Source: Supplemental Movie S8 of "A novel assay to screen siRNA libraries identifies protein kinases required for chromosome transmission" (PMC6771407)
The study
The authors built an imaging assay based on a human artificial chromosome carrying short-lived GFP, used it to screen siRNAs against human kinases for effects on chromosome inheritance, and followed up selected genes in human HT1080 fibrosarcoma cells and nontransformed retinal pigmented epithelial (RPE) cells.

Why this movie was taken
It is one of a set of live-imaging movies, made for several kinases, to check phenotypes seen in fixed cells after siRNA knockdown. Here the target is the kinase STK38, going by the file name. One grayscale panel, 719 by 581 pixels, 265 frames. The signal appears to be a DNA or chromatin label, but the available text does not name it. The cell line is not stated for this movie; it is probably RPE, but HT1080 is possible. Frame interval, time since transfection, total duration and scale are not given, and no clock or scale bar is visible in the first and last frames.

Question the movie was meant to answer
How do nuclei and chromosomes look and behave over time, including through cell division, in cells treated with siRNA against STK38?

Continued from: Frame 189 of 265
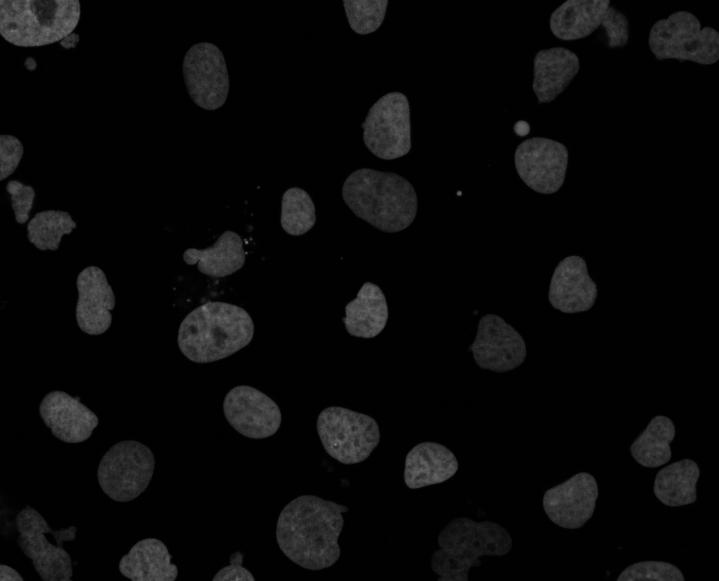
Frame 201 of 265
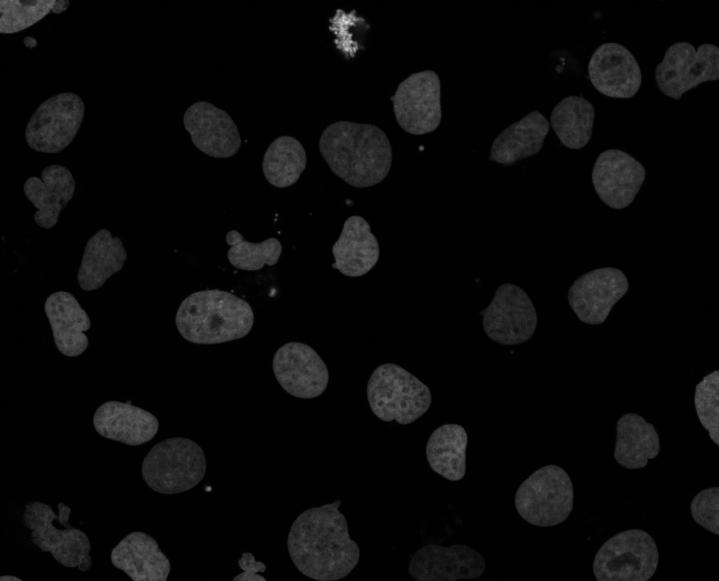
The cell at the top edge enters mitosis: its nucleus is still in interphase at frame 193, turns coarsely granular by 197, and by 199 is a ragged set of bright chromosomes around a clear area. At 201 the chromosomes are gathered into a clump with a bay on one side, a prometaphase arrangement probably organised by the unseen spindle. Alignment remains untested.

The newest left daughters diverge as they expand in early G1. One fills its notches and elongates, while the other swells but becomes clearly three-lobed, so strong lobing can emerge after a division. The sampled frames do not show whether it will last. The bud beside the debris keeps its narrow neck while its nucleus bends, favouring a stable envelope constriction over a brief bleb.

The round body changes partner again: the nucleus it accompanied moves away, and the body meets the tip of the angular nucleus by 194 to 197, then lies blurred over or under it. A body that passes from one cell's nucleus to another's belongs to neither, which fits persistent debris, perhaps adhering to or taken up by the cells.

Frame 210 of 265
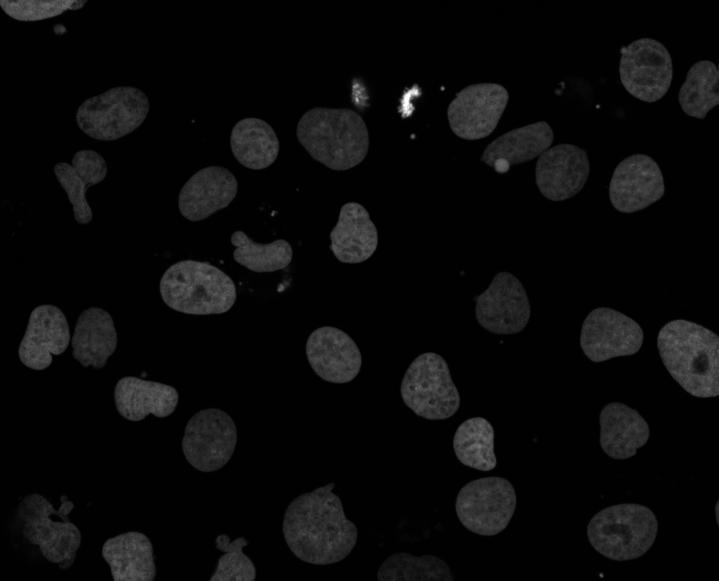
The cell at the top completes the step left open last time: it aligns its chromosomes and segregates them quickly. The bay has closed into a plate by frame 203, which holds through 208. At 209 the sister sets are parting with threadlike arms trailing between them, and by 210 they are two compact, well-separated groups, as expected when cohesin is cleaved and spindle forces pull the centromeres apart. No bridge or laggard is evident, though the dimmer set is out of focus, probably because the spindle was tilted. Its plate lasted only about six frames, so alignment was not prolonged here.

The three-lobed daughter stretches into a forked nucleus with its lobes still connected, so this shape outlasts the first early-G1 expansion. The budded nucleus keeps its neck. By contrast, the oval nucleus above the debris gains a notch at 203 to 204 and loses it by 209 without dividing.

The round body stays over the angular nucleus's tip and becomes distinct at 209. Having begun outside a different, intact nucleus at the start of the movie, it is more likely debris adhering to or inside this cell than its micronucleus.

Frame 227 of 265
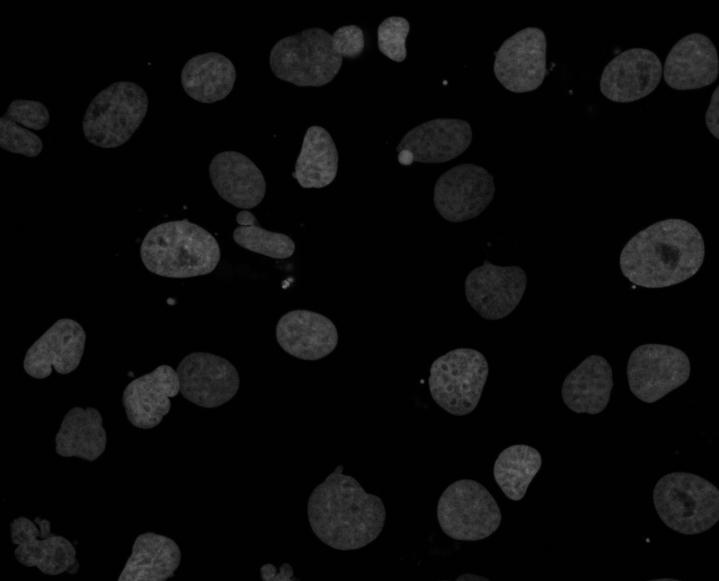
The top cell leaves mitosis and rebuilds its nuclei, perhaps more than two. Its bright chromosome sets dim and swell from frame 216, as expected when mitotic phosphorylation is reversed. One passes through a V shape at 216 to 219 and is still waisted at 227. The other, out of focus around 211 to 213, becomes a small, rounded nucleus, and from about 223 a faint, blurred body appears against its inner side. This could be a second lobe or nucleus of that daughter at another height, or an unrelated overlying nucleus.

The forked daughter now looks like two separate bodies from about 216 to 219, still moving together, so I was too quick to treat its lobes as durably connected. The neck may have pinched through or thinned below detection. The bud beside the debris shows a similar change: by 224 to 227 a dark line crosses its neck. This could be a micronucleus forming by interphase budding, or just a tighter constriction.

Of the two sisters from the left cell that divided near frame 147, the nearly smooth one gains a cleft by about 212 and becomes lobed by 224, while its sister keeps a deep notch. Lobing can therefore develop long after mitotic exit. No clearly visible cell enters mitosis.

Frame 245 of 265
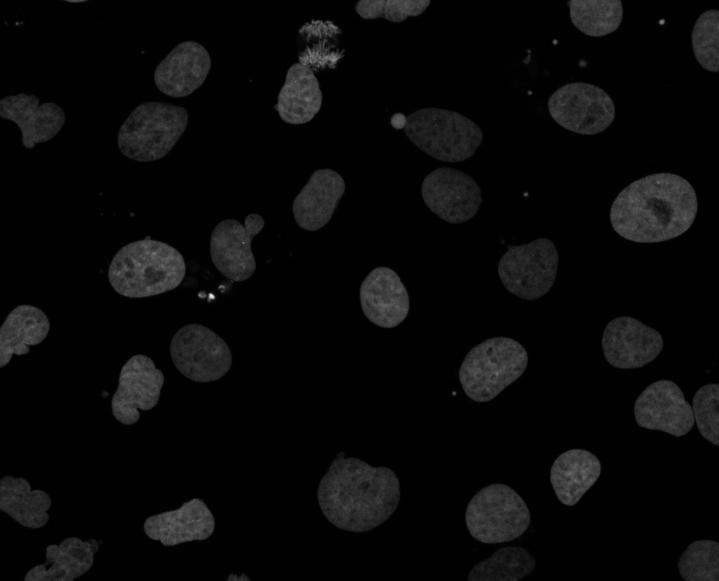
The large oval nucleus at the top, beside the recently divided pair, passes from late G2 to anaphase within this interval. Its texture is only slightly coarser at frame 230. By 233 its chromosomes are condensed into a granular ring with a bay, as expected around envelope breakdown, and from 236 to 244 they hold a plate with arms projecting. At 245 two sets face each other across a gap with arms trailing inward, presumably after cohesin cleavage. The plate lasted about nine frames, again within the range seen, and no clear laggard is visible, though segregation is still in progress.

The faint body beside the newer top pair comes into focus by 232, so three nuclear bodies now lie in a row: the larger sister and two smaller ones that keep close as they move to the field edge. One daughter may have rebuilt its chromatin as two nuclei or one deeply divided nucleus, but a third cell's nucleus cannot be excluded.

I was wrong to suggest the forked daughter had split: by 245 its lobes form one continuous body, so a deep fold or overlap probably hid the connection. The bud beside the debris looks detached around 233 but joins its nucleus by a narrow neck at 245, which also weakens interphase micronucleus formation. The round body stays against the pointed nucleus's tip.

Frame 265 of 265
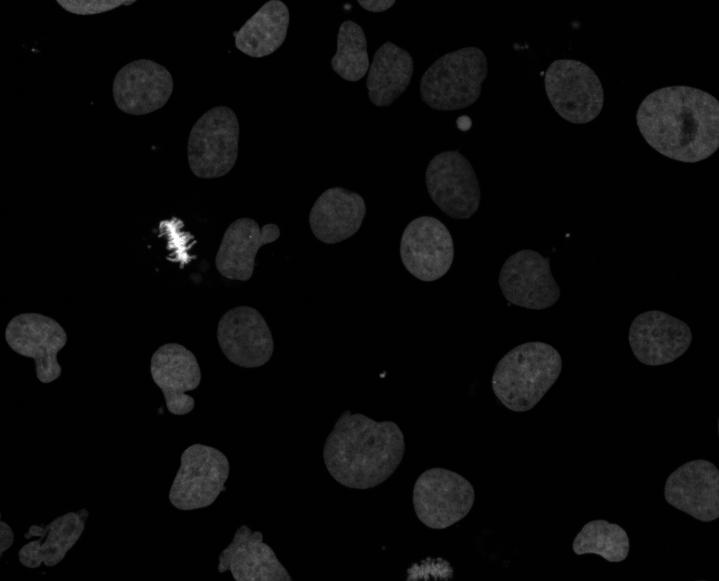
The cell beside the debris condenses and aligns its chromosomes, while the top cell finishes dividing. The first nucleus is still in interphase at frame 252, coarsens by 255 to 256, becomes densely granular in prophase at 258 and holds a plate from 262 to the end, unsegregated. The bright debris fades from 258 as this cell presumably rounds up, so it was probably attached to or inside that cell and shifted out of focus. A cropped cell at the lower edge condenses by 256 and also forms a plate. The top cell's sets are apart by 246 and rebuild two nuclei, one notched, without a visible bridge.

The budded nucleus keeps its neck. The two lobed nuclei at the left each draw out into a head and stalked lobe. They are the two sisters of the left cell that divided at frame 147, so both daughters of one division with no error visible in focus end strongly misshapen. That points to something they share, such as an inherited chromosome or envelope defect, or the same local forces. The round body ends clear of its nucleus, as expected of debris.

Overall, cells here align and visibly segregate chromosomes, yet irregular nuclei are common. They are much rarer in the study's negative-control movie, which makes a link to the siRNA plausible, though one field each cannot prove that STK38 loss causes it.

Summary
These human cells condense their replicated DNA, align it on an unseen spindle, separate the sisters and rebuild nuclei. The chromatin label shows thirteen divisions reaching separated chromosome sets, at frames 30, 50, 56, 61, 124, 147, 148, 160, 162, 175, 182, 210 and 246. Plates lasted roughly 4 to 15 frames. Thin chromatin strands or trailing arms span part or all of the gap at 124, 162 and 175. The first two vanish within a frame or two, while the third is lost when the sets leave focus. No detached laggard is evident where sets are in focus. A cell beside the debris and a cropped cell still hold plates at 265.

Nuclear shape is the more variable feature. Many daughters emerge notched or waisted; some smooth as chromatin decondenses and the envelope expands, while others keep or later develop lobes or buds. Interphase nuclei also bend and recover without dividing, probably under cytoskeletal load as the cells migrate. Strongly lobed nuclei were present from frame 1, and none clearly tracked was seen dividing. A round bright body that passes between several nuclei was already outside a nucleus at frame 1 and is probably debris, not a micronucleus formed here. More nuclei occupy the field by the end, through division and probably also migration.

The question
The movie answers this partly. Treated cells enter mitosis, form plates and visibly segregate chromosomes (19 to 30, 113 to 124, 134 to 162, 231 to 246), without uniform metaphase arrest. Nuclei are often lobed, notched or budded (1, 72, 189, 265).

The study's negative-control movie helps. About one in five sampled nuclear outlines is clearly concave here, against about one in seventeen in the control, where several are touching nuclei or faint outlines. The same nuclei recur between samples, so these are descriptions, not independent counts. Four control divisions followed closely held plates for about 3 to 5 frames, so some plates here look long, but only if the two movies share a frame interval, which is not given.

It cannot show that STK38 loss causes this: there is one field each, no depletion measurement, rescue or time scale. Loss of a single chromosome, or of the artificial chromosome, could escape a bulk chromatin label, and cytokinesis and out-of-focus chromosomes are unseen.

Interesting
1. Both sisters of the cell dividing at 147 end with stalked, lobed nuclei at 265, although one was nearly smooth as late as about 206. A third daughter, from another division, keeps a budded neck from about 174 to 265. Weak lamina, a mispositioned chromosome or shared local forces could explain this. I am confident of the lineage and shapes, not their cause. Imaging lamin, centromeres and chromatin in three dimensions, with control and rescued cells, would test it.

2. In several divisions one sister set blurs out of focus just after anaphase (62 to 64, 148, 211 to 212), which suggests tilted spindles. In other work, persistently active NDR1, rather than its loss, misorients spindles (PMC4460818), so any link to depletion is uncertain. Spindle-pole imaging in three dimensions, in control and knockdown cells, would decide.

3. Mitotic entries seem clustered: none was clearly seen between about 47 and 112, then several from 134 to 172. Partial synchrony, perhaps from plating or transfection, is possible, but chance is too with so few cells. A cell-cycle reporter such as FUCCI, across many fields, would distinguish them.

4. The deeply lobed nuclei present from early on, including the dim one at lower right, persist without visible division. They may be arrested or polyploid after slippage or failed cytokinesis, but their origin predates the movie and tracking is incomplete, so confidence is low. DNA-content measurement, p21 staining and centrosome counts would test this.

